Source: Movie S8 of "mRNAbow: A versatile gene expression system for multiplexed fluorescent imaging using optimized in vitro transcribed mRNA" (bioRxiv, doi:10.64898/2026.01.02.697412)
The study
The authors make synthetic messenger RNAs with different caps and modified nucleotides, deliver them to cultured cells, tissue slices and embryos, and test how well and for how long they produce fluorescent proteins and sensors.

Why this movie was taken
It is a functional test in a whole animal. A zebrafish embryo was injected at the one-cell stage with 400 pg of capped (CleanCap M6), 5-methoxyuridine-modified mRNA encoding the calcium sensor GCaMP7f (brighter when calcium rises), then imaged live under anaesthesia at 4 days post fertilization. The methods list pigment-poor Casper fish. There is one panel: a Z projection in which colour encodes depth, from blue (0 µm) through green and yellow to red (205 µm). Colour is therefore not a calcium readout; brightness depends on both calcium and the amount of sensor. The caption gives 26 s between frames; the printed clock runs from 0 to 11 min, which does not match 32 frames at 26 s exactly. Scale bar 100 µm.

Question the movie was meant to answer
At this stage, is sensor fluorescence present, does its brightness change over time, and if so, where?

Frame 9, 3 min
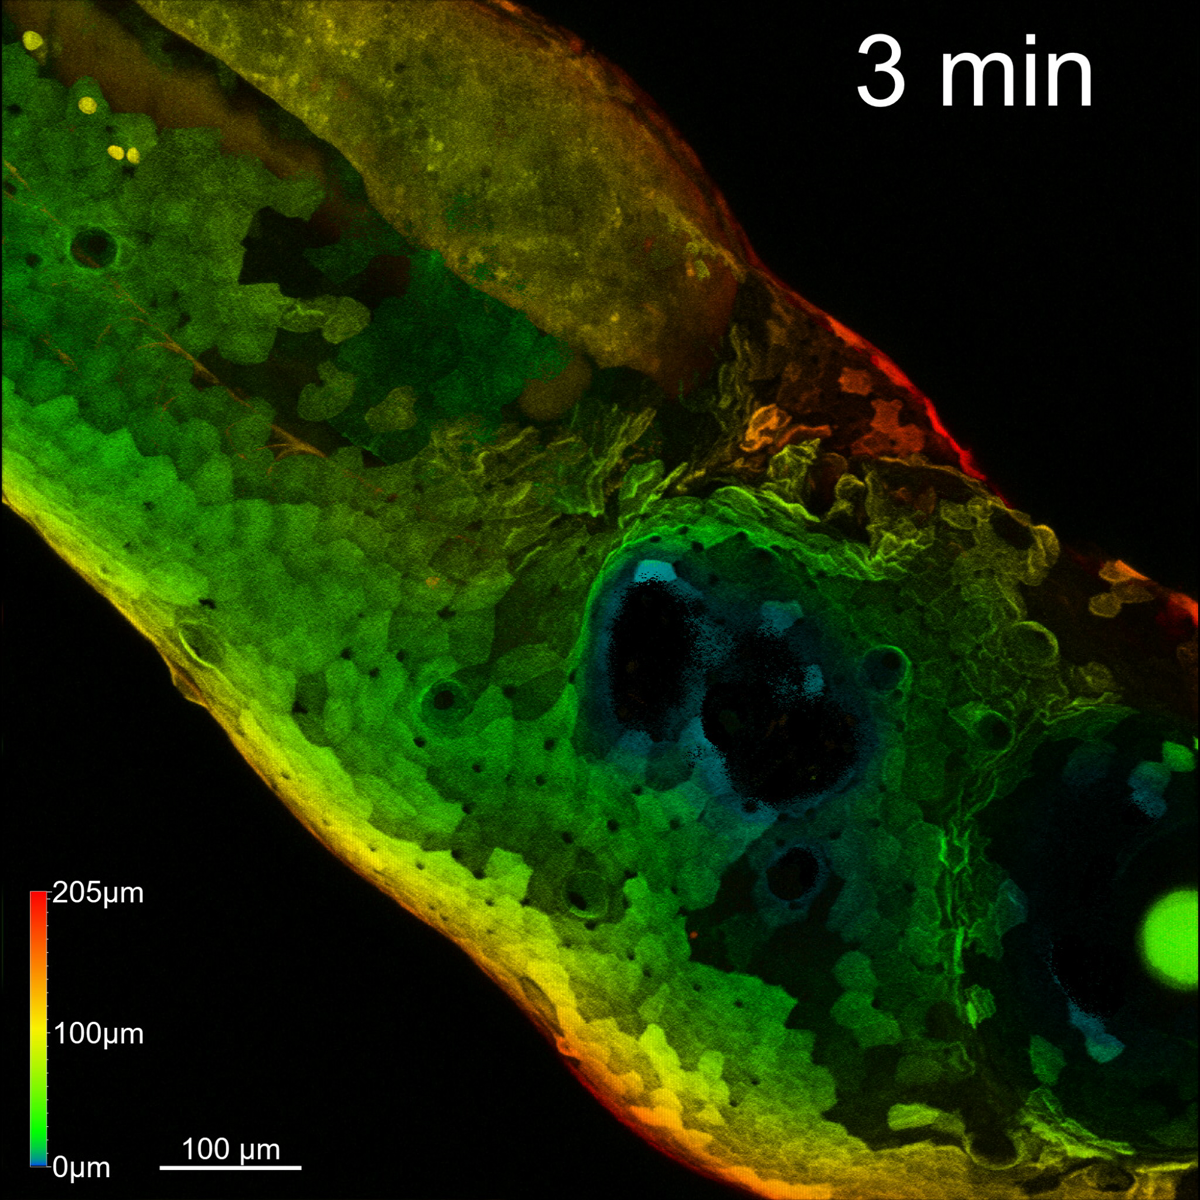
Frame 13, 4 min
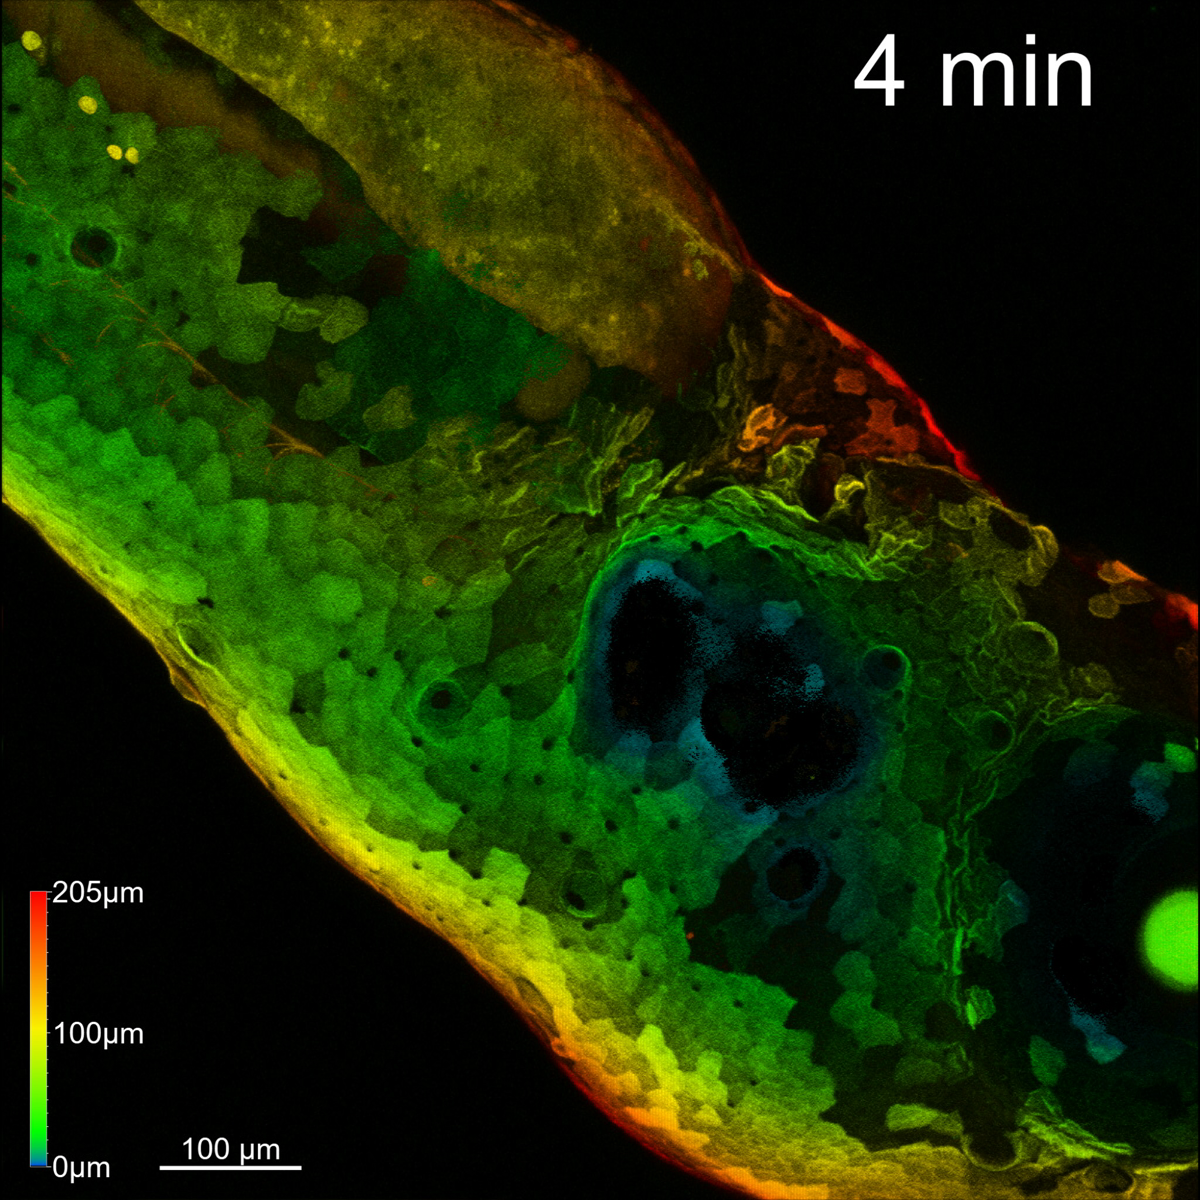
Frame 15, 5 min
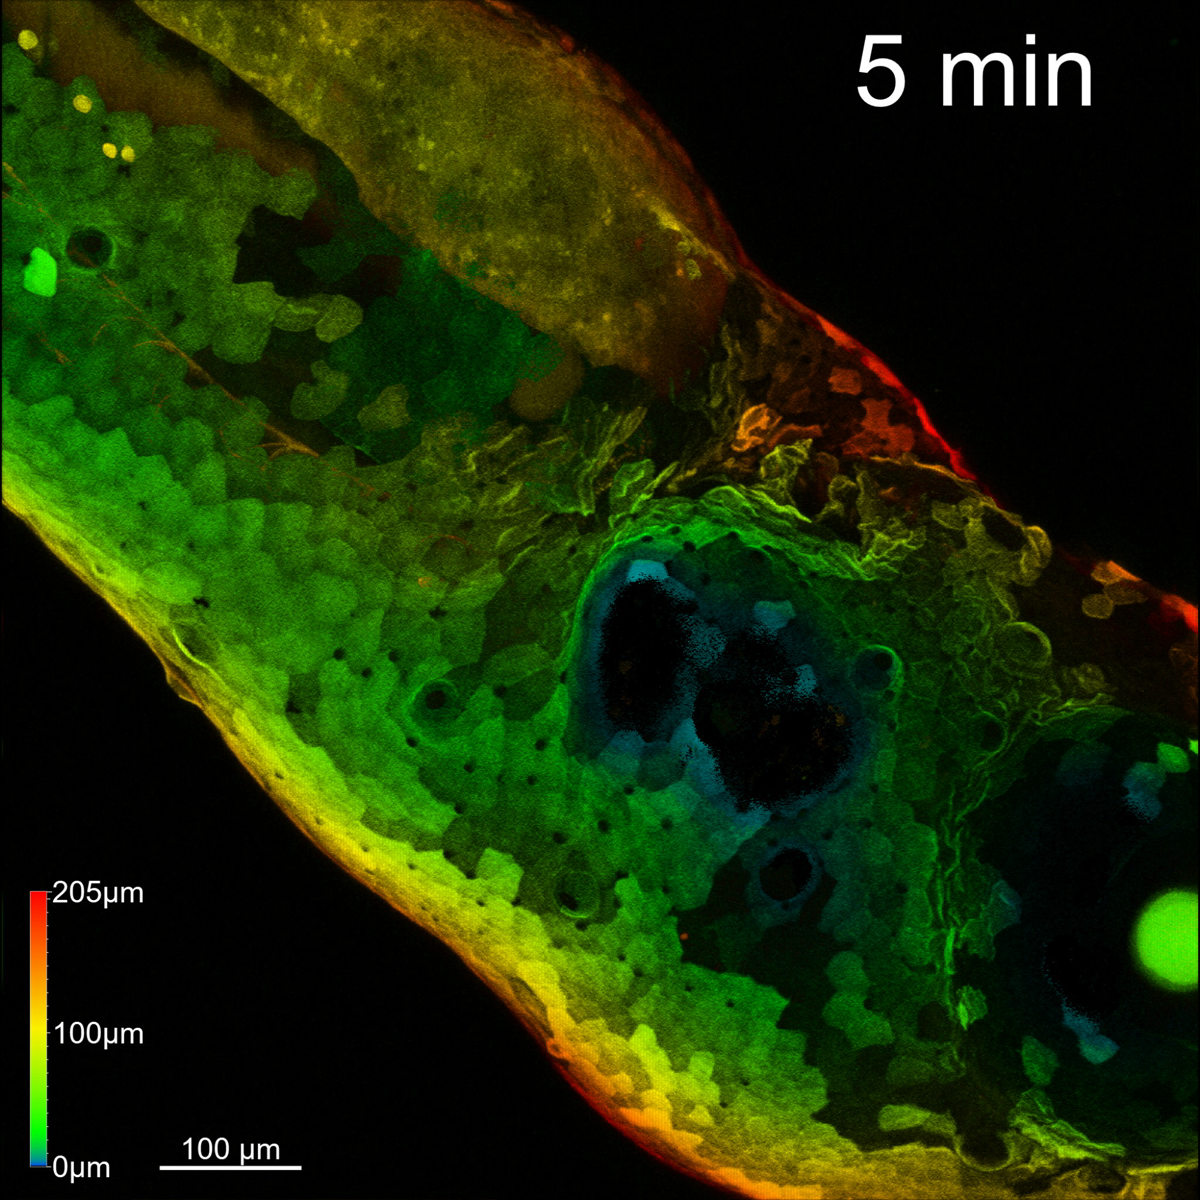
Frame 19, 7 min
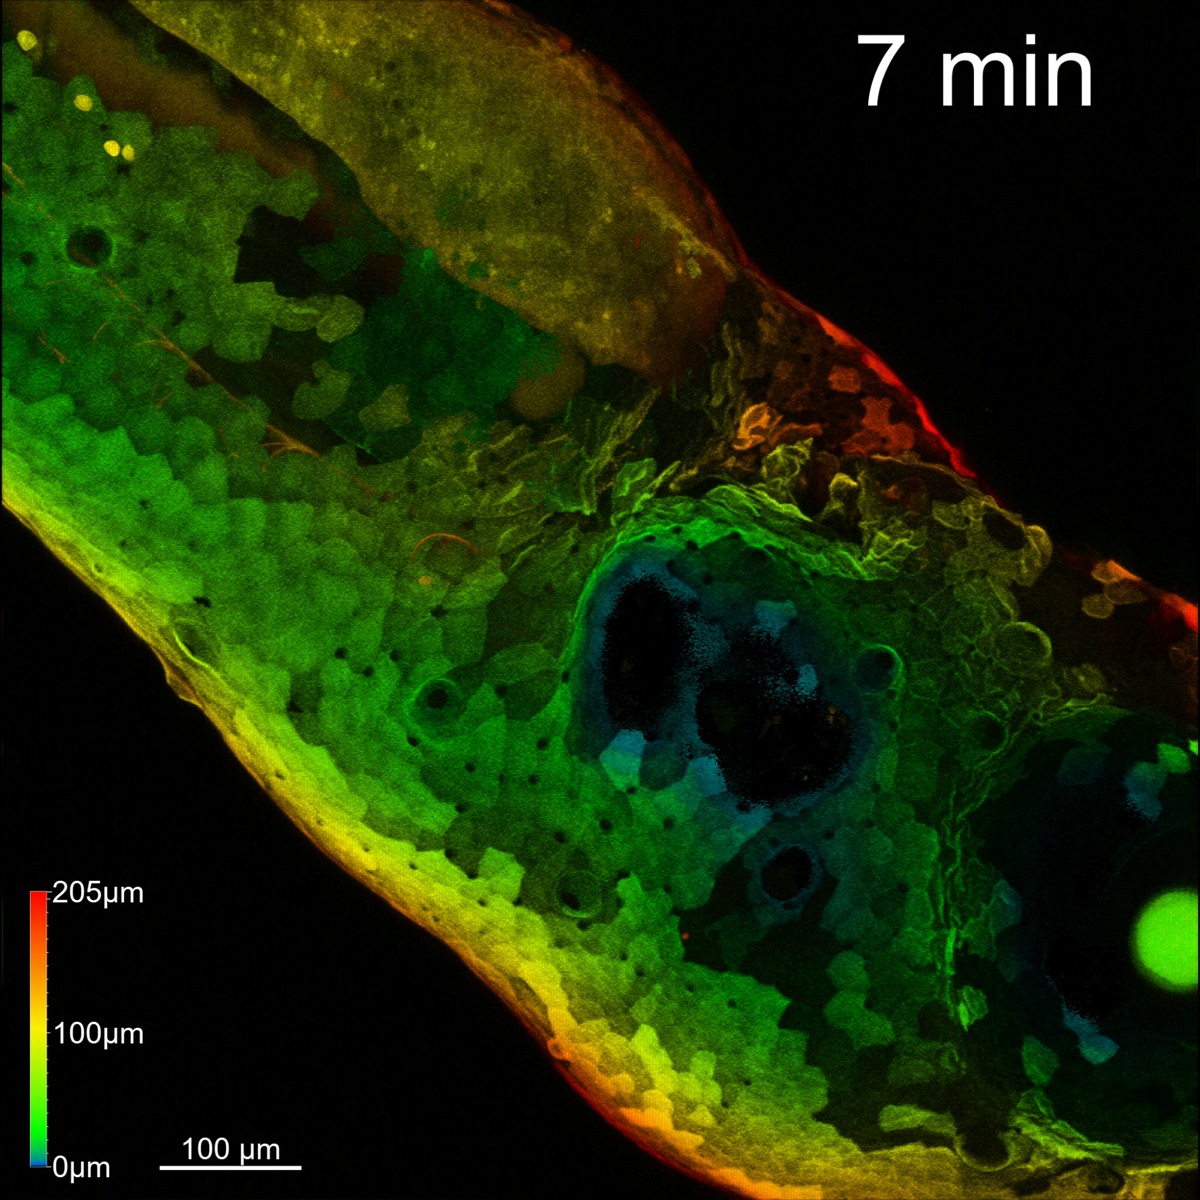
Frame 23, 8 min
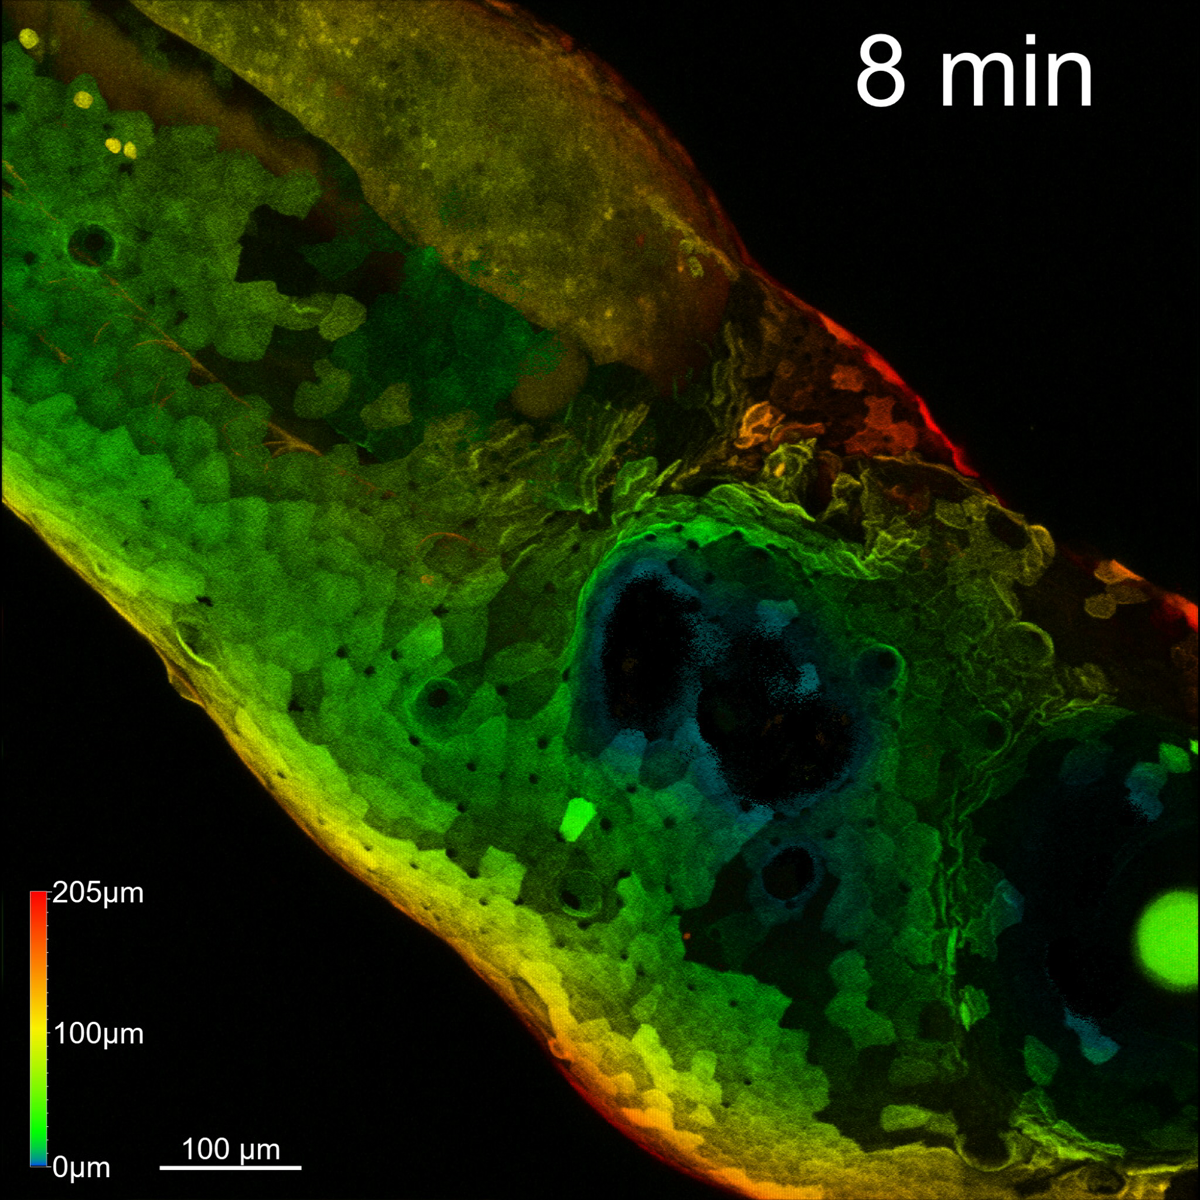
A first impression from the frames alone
One ear-margin cell fires three times to a similar peak, with unequal intervals. Frames: the same polygon is bright from about frame 9, again at 14-15 and again at 25-27, with recovery between. Its direct neighbour is high in frames 1-4 and does not join these later events. Known: repeated calcium spikes need reloading of stores or renewed entry. Inference: a similar peak each time suggests an all-or-none local mechanism, such as IP3 store release or stretch-gated entry in skin pulled over the ear. The uneven gaps argue against a strict pacemaker. The adjacent cell's earlier rise makes this a local hot spot, perhaps with neighbours taking turns.

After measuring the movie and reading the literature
One skin cell over the ear flashes thrice
In one live zebrafish larva, one skin cell at the edge of the ear brightened three times in about ten minutes while its neighbours stayed steady, most simply a calcium signal of the sporadic kind already known in fish skin; one movie cannot show that the ear or stretch causes it.

What cannot be settled here comes first. There is one fish, no calcium-insensitive reference, no drug and one stack every 21-26 s, so cause and mechanism are untested.

The skin of this 4-day zebrafish larva is a patchwork of polygonal cells, most of them steady. A few brighten as whole cells for one to several frames and fade. The cell in question lies at the ventral, tailward rim of the ear, beside a dark patch where the bulging skin seems to leave the imaged volume.

The observation holds for this 1 cell and its 3 events. After local registration it goes from about 80 display units to 139 at frame 9, falls to 103, rises to 139 at frame 14, falls to about 65, and rises to 144 at frame 26. Quiet noise is about 2 units. The three outlines overlap with IoU 0.87-0.89, so this is one cell. The surrounding ring stays level, the earlier-active neighbour stays dark, and the dark-patch area does not track the events, which argues against focus. The colours are not clipped.

Several measurements go against the first reading. Recovery between the first two events is partial. Peaks match only in displayed brightness; the rises are 60, 36 and 79 units. 'All-or-none' is possible but not shown, and two gaps cannot exclude a noisy pacemaker. The second event begins during a tissue shift between frames 13 and 15; the other two do not.

Is it special to the ear? By a strict recount 7 of about 46 ear cells and 6 of about 122 flank cells were active (Fisher p = 0.046). The difference weakens to p = 0.07 when cells already bright in frame 1 are dropped, or if flank cells are larger than assumed. Detection was equally sensitive in both regions. The region was chosen after seeing events, so this is a hint. A second ear cell fires twice. A triple-firing cell has a chance of 0.027-0.085 at rates that include it, and about 0.015-0.03 without it, so a repeat-prone cell is possible.

The paper says that spontaneous transients occur in the skin in this video, without traces or location; the figures I opened show no calcium. Sporadic single-cell calcium signals in larval zebrafish skin are reported at a similar fraction (3 of about 24 cells in 15 min, PMC10328535), and repeated spiking of single epidermal cells in mouse (PMC10140546). This is a real, well-measured example of a known behaviour. The only possibly new part is the weak ear excess, which needs more fish.

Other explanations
1. Focus or tissue movement at the edge of the stack. For: the cell is blue (near 0 um), beside a dark zone where the skin appears cut off, and tissue jumps about 7 px between frames 13 and 15. Against: ring, neighbours and dark-zone area (28,200-29,900 px) do not follow the three events; events 1 and 3 come without a jump. Likelihood 0.04.
2. Different overlapping cells, for example periderm and basal. For: projection, no layer marker. Against: registered footprints IoU 0.87-0.89. Likelihood 0.05.
3. Stretch or movement triggers it. For: event 2 starts at frame 14, inside the 13-15 shift. Against: 2 of 3 events have no matching shift. Likelihood 0.15 as a contributor, compatible with calcium.
4. All-or-none store release. For: displayed peaks agree within 4%. Against: preceding level, rise and duration differ; peaks are undersampled at 21-26 s per stack; sensor saturation could also equalise peaks. Undecided.
5. Strict pacemaker. Two unequal gaps argue weakly against it; too few to test.
6. Neighbours taking turns. One neighbour falls by frame 6 and the target rises at 9: one ordered pair, no test possible.
7. Dying or injured cell. Against: it keeps its outline and recovers. Long-term fate is not seen. Likelihood 0.03.

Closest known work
Nearest: PMC10328535 (opened): beta-actin GCaMP6 zebrafish larvae; without induced death 'only sporadic and weak' calcium signals in individual cells, 3 cells in 15 min among about 24. Same: asynchronous single-cell skin transients, similar fraction active (here 13-14 of an estimated 168 ear and flank cells). Left as new: one cell firing three times, and a weak ear excess; neither appears in the passages read.
PMC10140546 (opened): mouse basal epidermis; 66% of signals are single cells spiking alone, and Fig. S1A shows one cell spiking repeatedly over 30 min. Same: repeated isolated single-cell spikes. Differs: mouse, basal layer, 2 s frames; the differentiated layer was silent.
PMC4510484 (opened): Drosophila embryo epithelium; rare single-cell spikes, mean 44 s with GCaMP, some mechanical sensitivity. Differs: species and stage.
PMC10564127 (search abstract only): Piezo1-linked spontaneous calcium transients in zebrafish satellite glia, not skin.

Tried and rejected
Display saturation as the cause of equal peaks (not clipped). Whole-field drift (under 2 px, though locally up to about 7 px). Low fixed-window overlap as evidence for different cells, resolved by local registration. The first event detector returned 105 candidates dominated by edges and movement and was replaced by a registered, shape-filtered one with a synthetic-event positive control; curation was still by hand. My first ear count (8 cells, p = 0.023) was narrowed to 7 (p = 0.046) after a strict recount. PMC13072079 had no match for calcium terms. The last two searches were refused because the quota was used, so absence of an ear-skin report is weakly tested.

